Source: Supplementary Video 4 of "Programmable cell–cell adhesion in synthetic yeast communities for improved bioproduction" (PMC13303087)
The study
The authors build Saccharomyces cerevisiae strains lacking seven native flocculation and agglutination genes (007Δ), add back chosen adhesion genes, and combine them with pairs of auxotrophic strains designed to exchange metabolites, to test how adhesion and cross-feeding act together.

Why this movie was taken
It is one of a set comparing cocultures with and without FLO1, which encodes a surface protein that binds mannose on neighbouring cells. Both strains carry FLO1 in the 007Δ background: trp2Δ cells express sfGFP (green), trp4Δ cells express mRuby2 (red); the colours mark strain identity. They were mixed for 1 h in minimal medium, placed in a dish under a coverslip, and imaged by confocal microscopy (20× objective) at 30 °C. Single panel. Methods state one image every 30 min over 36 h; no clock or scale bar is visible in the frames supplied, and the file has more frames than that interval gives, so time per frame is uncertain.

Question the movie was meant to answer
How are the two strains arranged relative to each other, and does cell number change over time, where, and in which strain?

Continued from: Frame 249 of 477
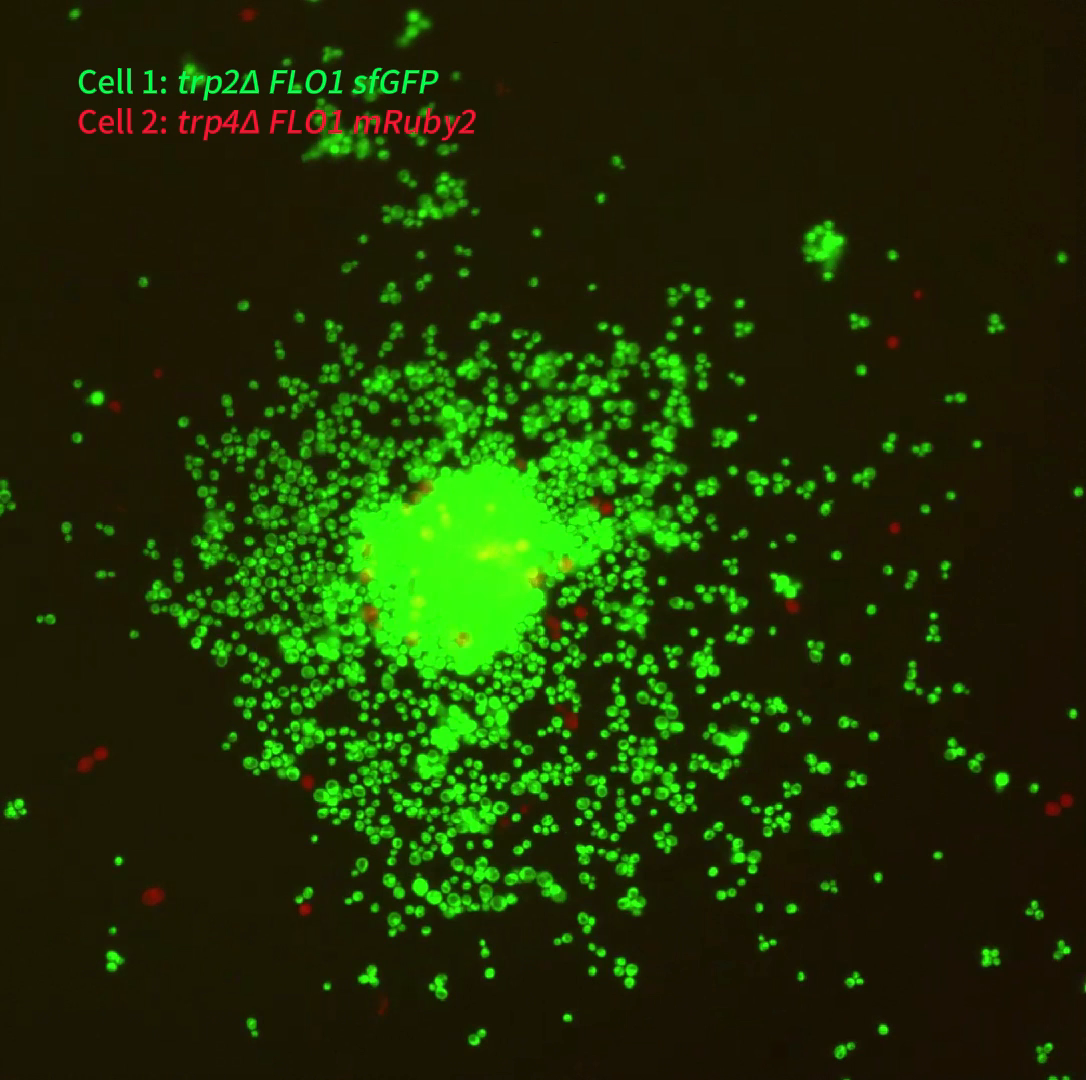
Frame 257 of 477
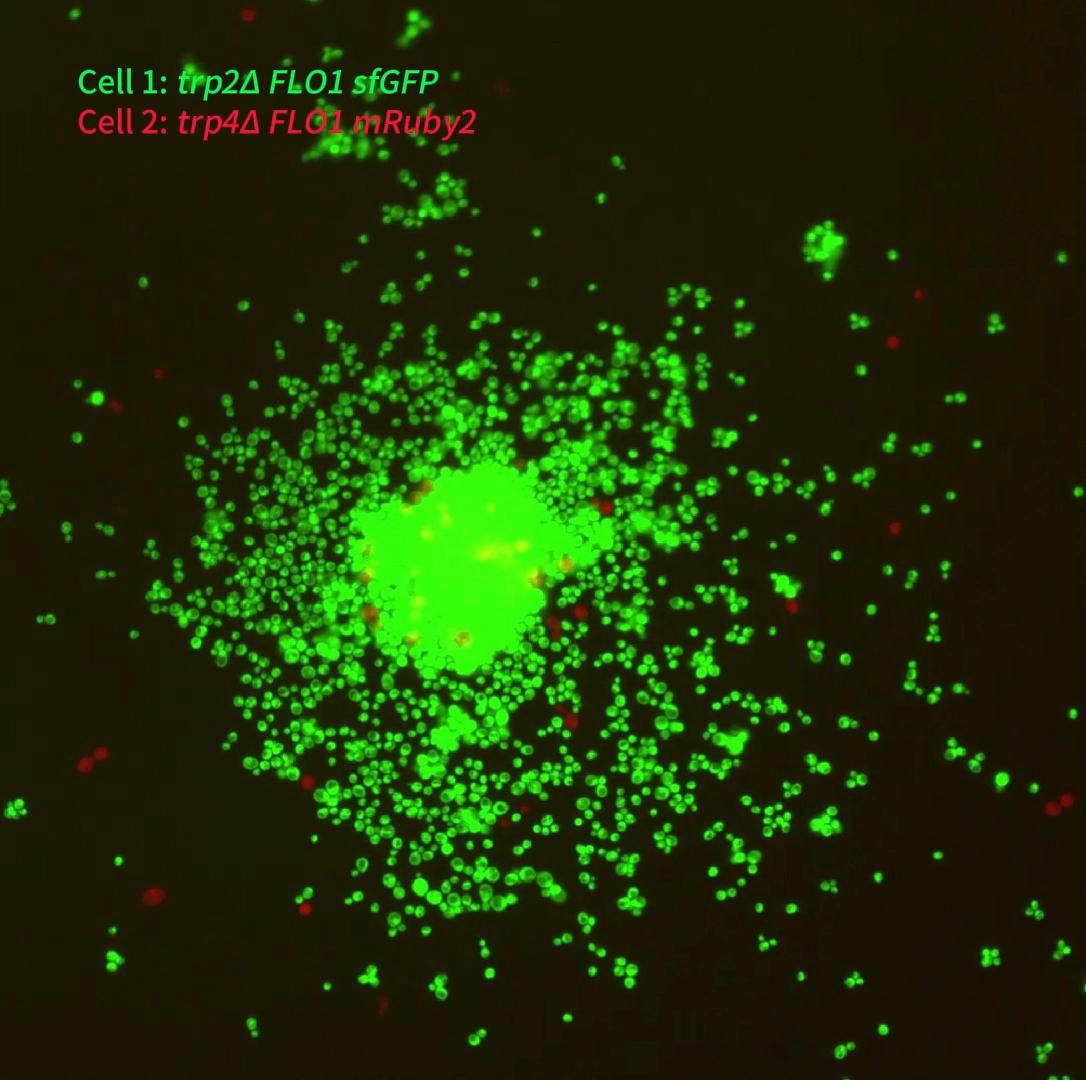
Neither strain visibly grows, divides or moves over this short interval. The dense trp2Δ core, its loose halo and the distant sfGFP clump keep the same cells in the same places, and the mRuby2-marked trp4Δ cells at the floc's margin stay where they had been pushed. Small sfGFP partners that could be buds do not enlarge, and the trp4Δ cells beside trp2Δ neighbours, including the one in the mixed pair, gain no bud.

Because even unattached halo cells, which shifted readily before, match so closely, the movie is probably holding one time point. This stillness is therefore not evidence that trp2Δ cells have run out of anthranilate or nutrients, nor that Flo1 has re-secured the loose cells. It also adds no independent evidence that trp4Δ cells remain starved of tryptophan; that inference still rests on their lack of clear division across the earlier intervals, when trp2Δ cells multiplied.

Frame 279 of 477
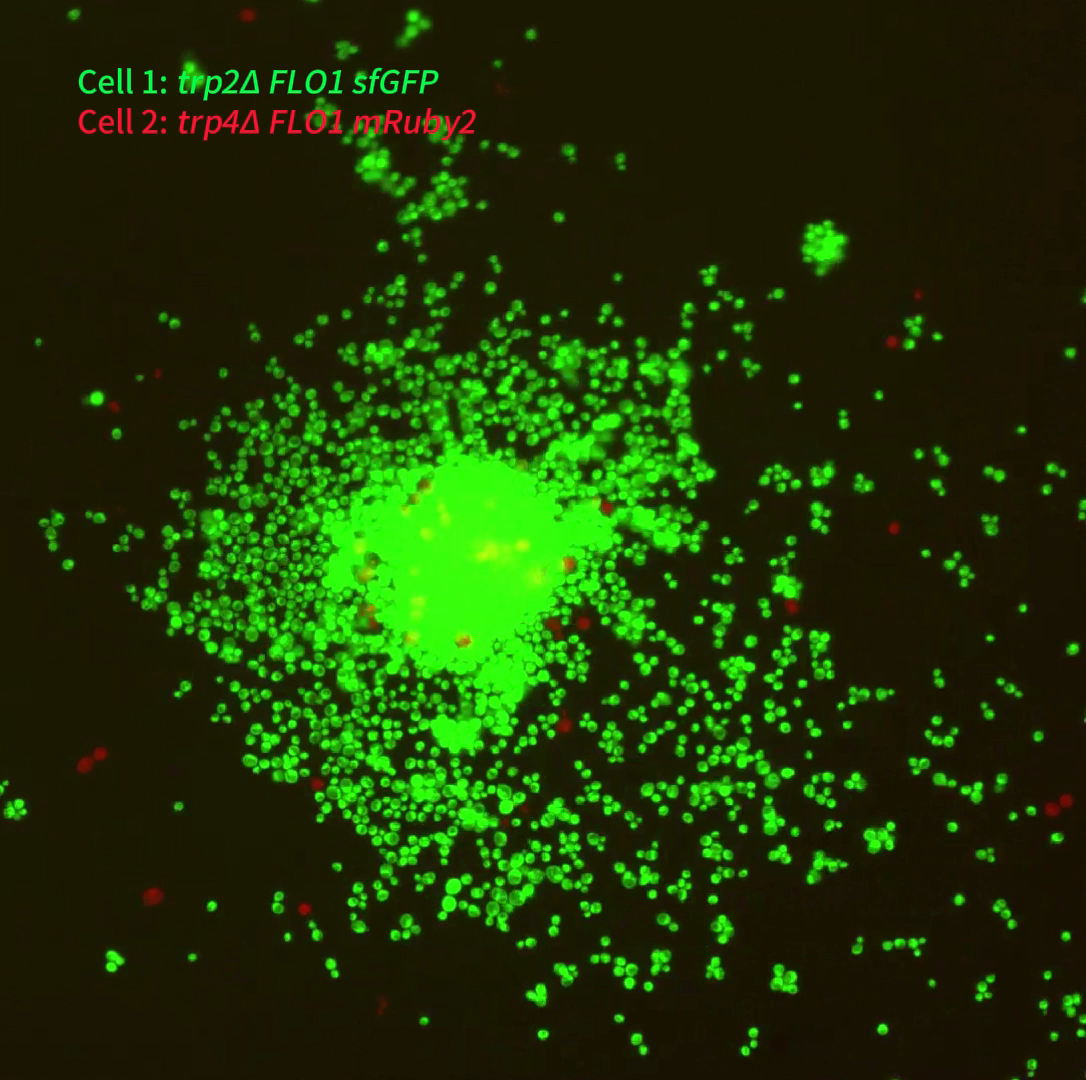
The trp2Δ cells are still multiplying, and the floc now grows over its trp4Δ neighbours as well as pushing them away. The dense sfGFP core swells outward past mRuby2 cells on one flank, and a tongue of packed cells emerges beside a clump that stays compact. The tongue appears quickly, so deeper cells being squeezed out probably add to local division. My earlier emphasis on trp4Δ cells being expelled was too one-sided: some are being buried.

Flo1 still seems to hold cells where they are crowded, but loose contacts do not last. The halo cells that had settled beside a lone trp4Δ cell have left it, while that cell stays put undivided. Other halo cells reshuffle and spread farther out, so brief contact does not guarantee binding.

No trp4Δ cell clearly divides, including the one in the mixed pair. The distant sfGFP clump remains cohesive without a visible partner, so cohesion there probably reflects Flo1 binding among sister cells, which would not improve exchange.

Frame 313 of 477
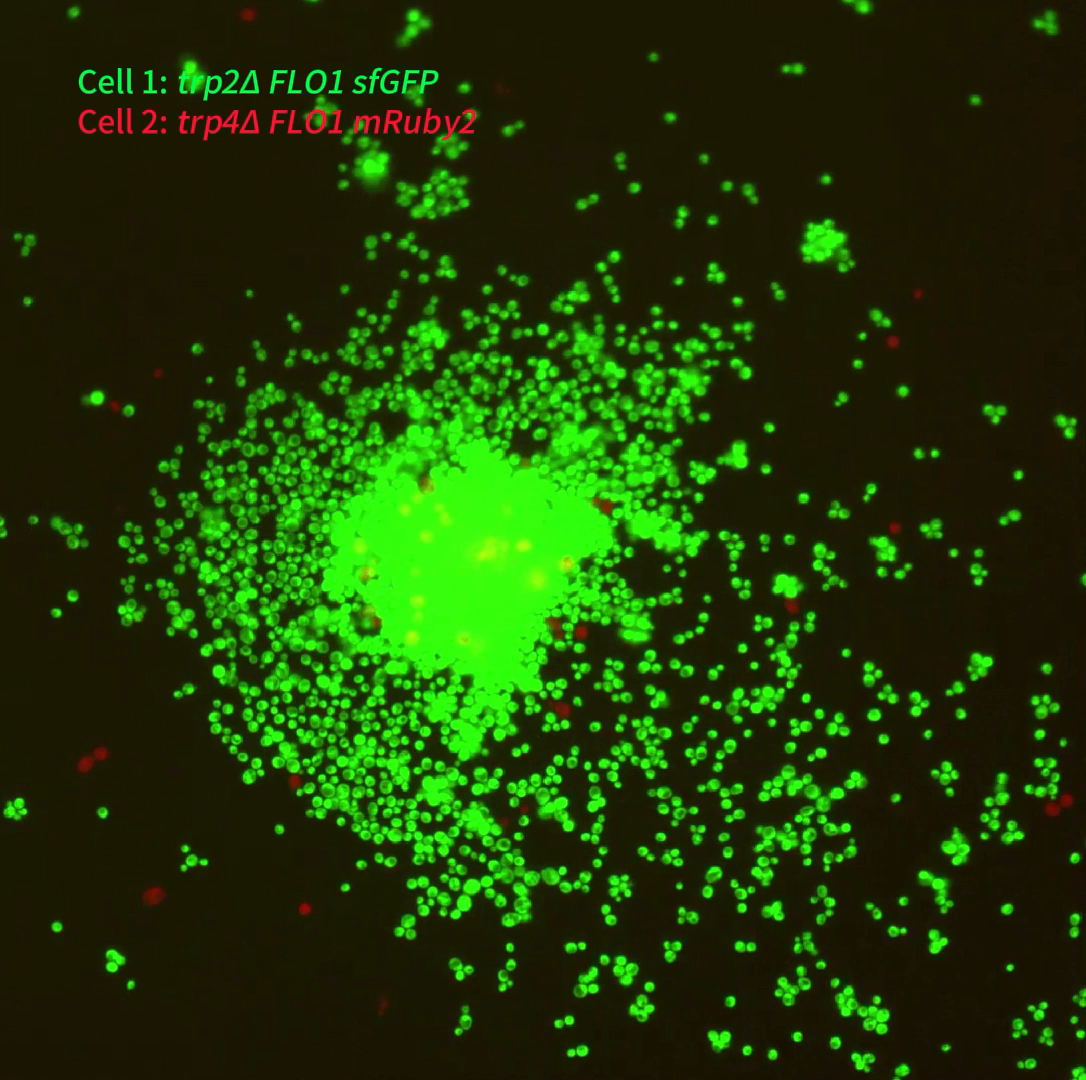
The trp2Δ cells keep multiplying, and the floc advances as a packed front that buries more of the trp4Δ cells at its edge. The sfGFP core widens on several flanks, the tongue thickens into it, and mRuby2 cells at the rim are overgrown or hemmed in by trp2Δ cells. This raises contact between strains without any visible trp4Δ division. The clump beside the tongue, which I called compact, loosens late in the interval.

Outside, several small trp2Δ groups drift steadily away from the floc as intact units, so mother–daughter attachment or Flo1 holds them together but not to the dish. Open medium separates many of them, so direct pushing by neighbours cannot explain all the drift; weak fluid flow, perhaps driven by the growing mass or its metabolism, is more likely. The trp4Δ cell touching a trp2Δ clump stays put while neighbours move past, probably because it is anchored to the dish. One halo mRuby2 cell moves outward, undivided. The distant sfGFP clump gains few cells at most.

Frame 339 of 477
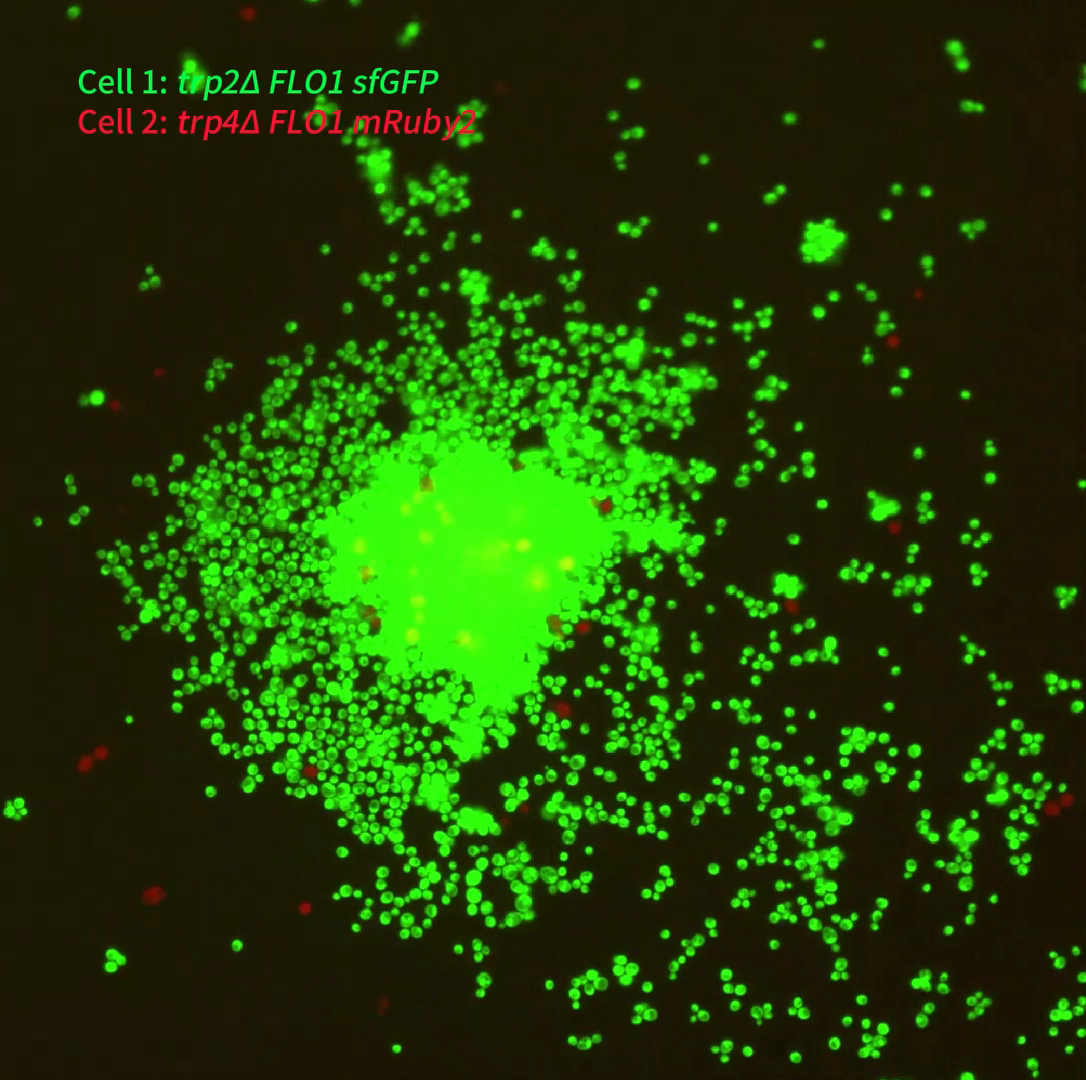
The trp2Δ cells now redistribute more than they visibly multiply. The sfGFP core widens slightly, but the distant clump and small groups that stay put gain few or no cells, so division away from the floc has probably slowed through limited anthranilate or another nutrient. The cells of those groups instead become larger and fuller, so their growth has not stopped; rising sfGFP brightness may exaggerate the swelling. Cells leaving the field prevent a full count.

Many mRuby2 cells visible within the core keep their positions as sfGFP cells change around them. They act as markers of a fixed base, held by Flo1 or by attachment to the dish. At the rim, some trp4Δ cells become easier to see, so burial is not steadily progressive.

The halo is still mobile, and one trp4Δ cell in it shifts back toward the floc. Since growth pressure would push it outward, this favours local fluid movement. A trp2Δ clump ends beside a lone trp4Δ cell farther out, but contact is too recent to test feeding. No trp4Δ cell clearly divides, including those with longer contact.

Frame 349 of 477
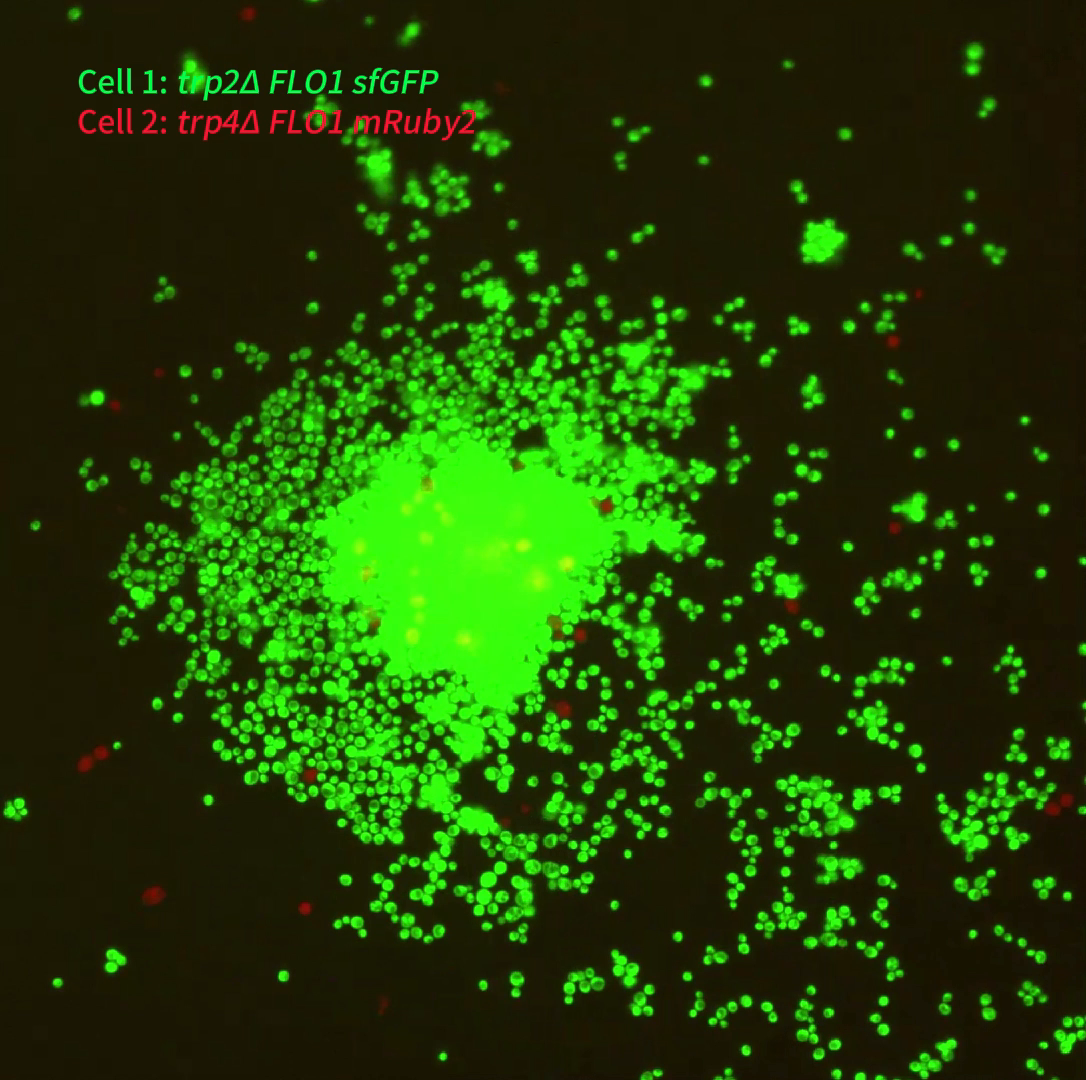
The loose trp2Δ cells rearrange from one image to the next, while the packed floc hardly changes and neither strain clearly gains cells. In the outer field, scattered sfGFP cells and small groups draw together into larger clumps with emptier medium between them. My earlier suggestion that separated cells meet too rarely to re-flocculate may therefore be too strong: weak flow could bring them together and Flo1 could then hold them, though this step alone cannot distinguish binding from chance gathering.

Contact with a partner remains unreliable. The trp2Δ clump that had just arrived beside a lone trp4Δ cell has moved away, leaving that mRuby2 cell in place and undivided. In contrast, the trp2Δ clump with a longer-standing trp4Δ neighbour stays beside it. The gathering clumps are overwhelmingly trp2Δ, so Flo1 would mainly be binding like to like simply because partners are now rare, adding cohesion but little exchange. No trp4Δ cell clearly divides, including the pair beside one of these clumps.

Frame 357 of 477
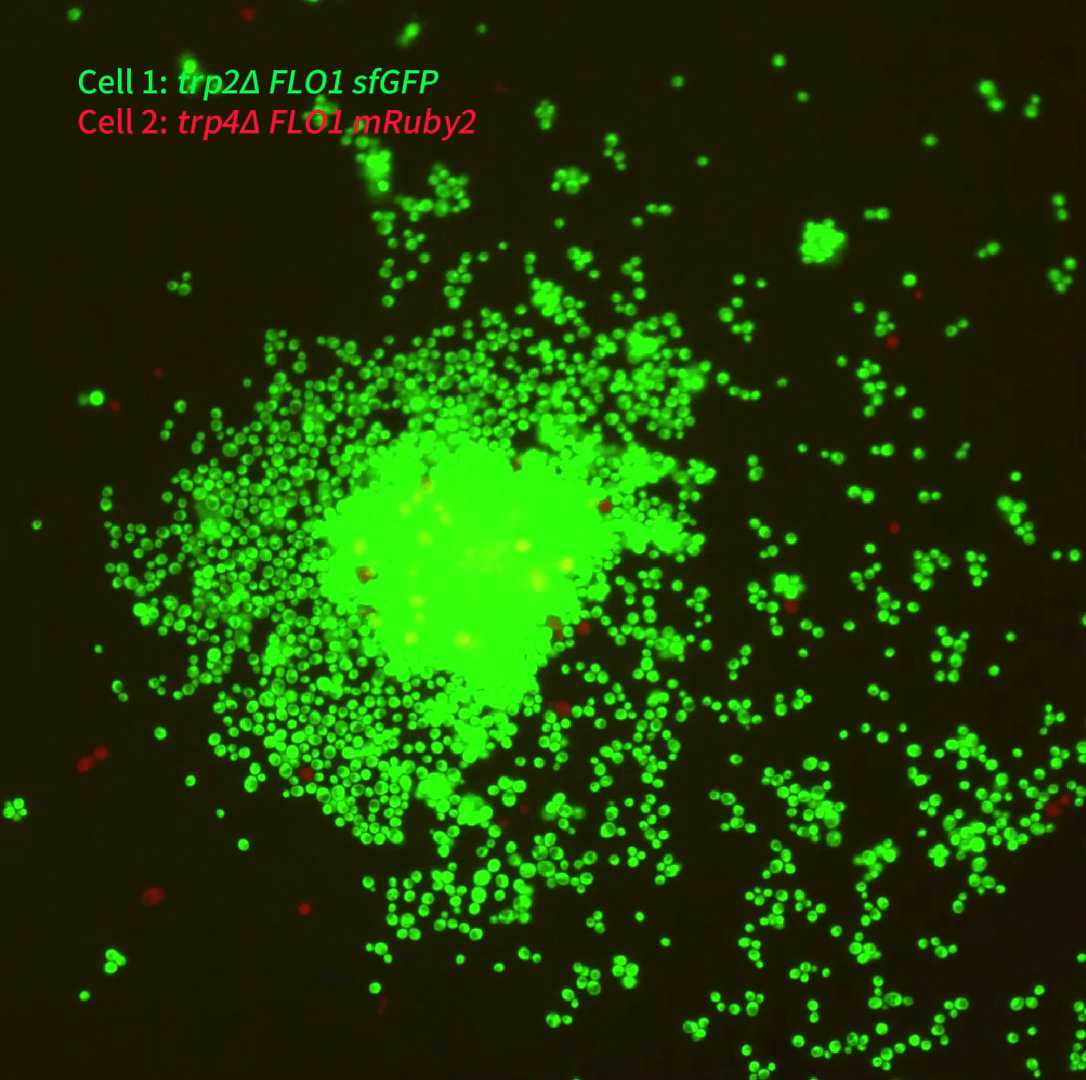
One cell of the trp4Δ pair suddenly shrinks while its attached partner keeps its size, which probably marks loss of cell contents or death after long tryptophan starvation. No sfGFP cell lies over it, so it is not simply hidden, and general bleaching would not spare its partner. The pair now has more trp2Δ neighbours, so their arrival brought no visible rescue and neither mRuby2 cell divides.

Loose trp2Δ cells keep being redistributed around an almost fixed floc, and Flo1 does not hold most of their new contacts. Some sfGFP clumps in the outer field open into strings and small groups, while other cells join the broad group around the trp4Δ pair, which itself spreads. The gathering I described is therefore partly reversible, which weakens the case for re-flocculation there; flow that carries cells together and apart fits better.

The tight distant clump and the trp2Δ clump beside a long-standing trp4Δ neighbour stay put, so some cohesion or dish attachment does persist. The packed core barely changes, though one mRuby2 cell on its flank becomes clearer as its sfGFP cover shifts. Small fixed trp2Δ groups gain no obvious cells.

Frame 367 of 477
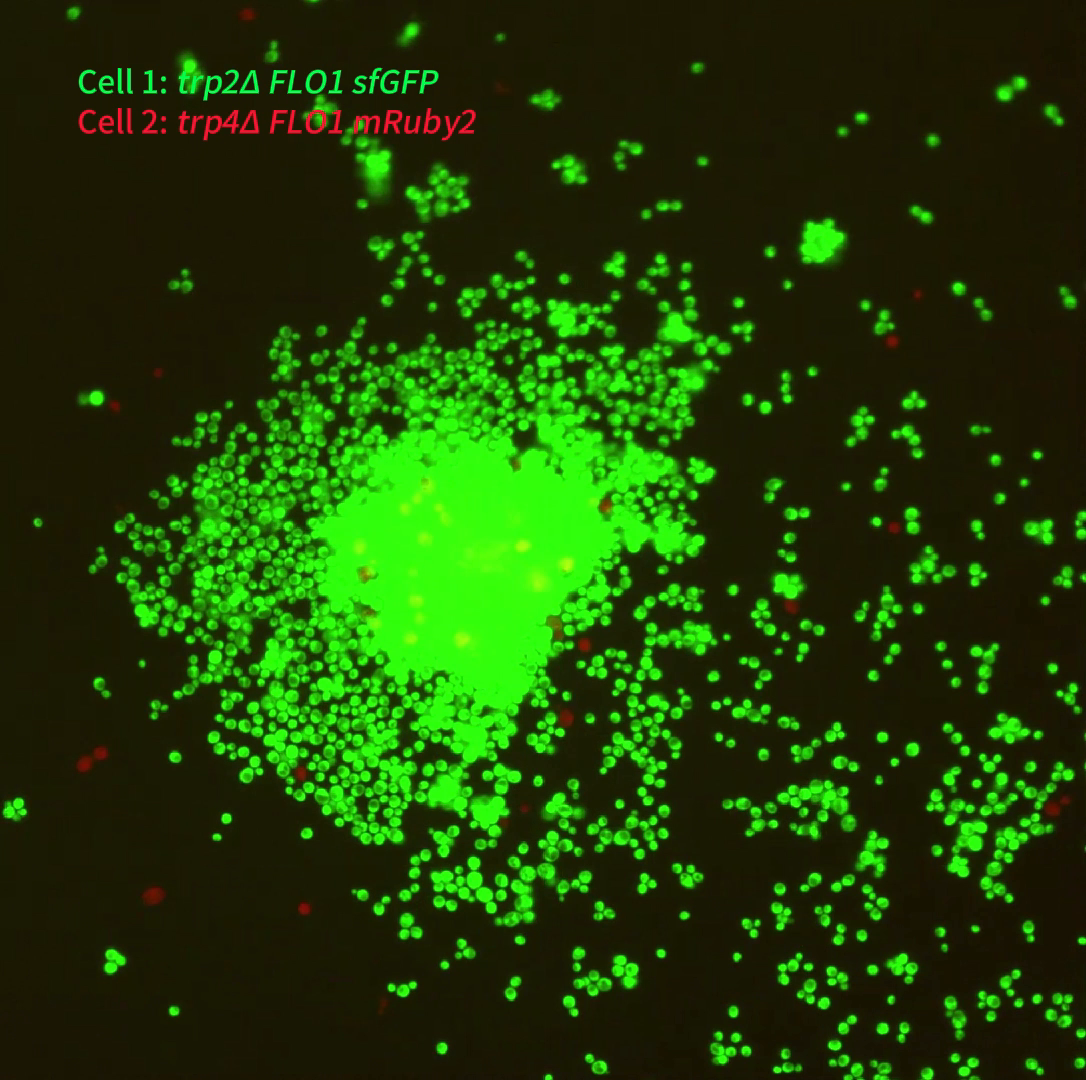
The trp2Δ cells are still being redistributed without clear growth, and fluid movement now looks like the main cause. The dense core and the mRuby2 cells within it stay fixed, but two mRuby2 cells just off its margin, both undivided, shift slightly away. Part of the halo draws toward the floc on its upper flank, while sfGFP clumps on the opposite side move away from it, broadly in the same direction. Outward growth pressure cannot drive both. The motion is not uniform, so this is probably a weak, uneven local current.

The loose group around the trp4Δ pair opens further and some trp2Δ neighbours move off. The shrunken cell of the pair stays small and dims with open medium around it, as expected if it is losing its contents, while its partner stays large. The trp2Δ clump with the long-standing trp4Δ neighbour holds, so only some contacts last.

Small trp2Δ groups that stay put, and the tight distant clump, gain no obvious cells, which fits slowed division there, though one recorded step is too short to establish arrest.

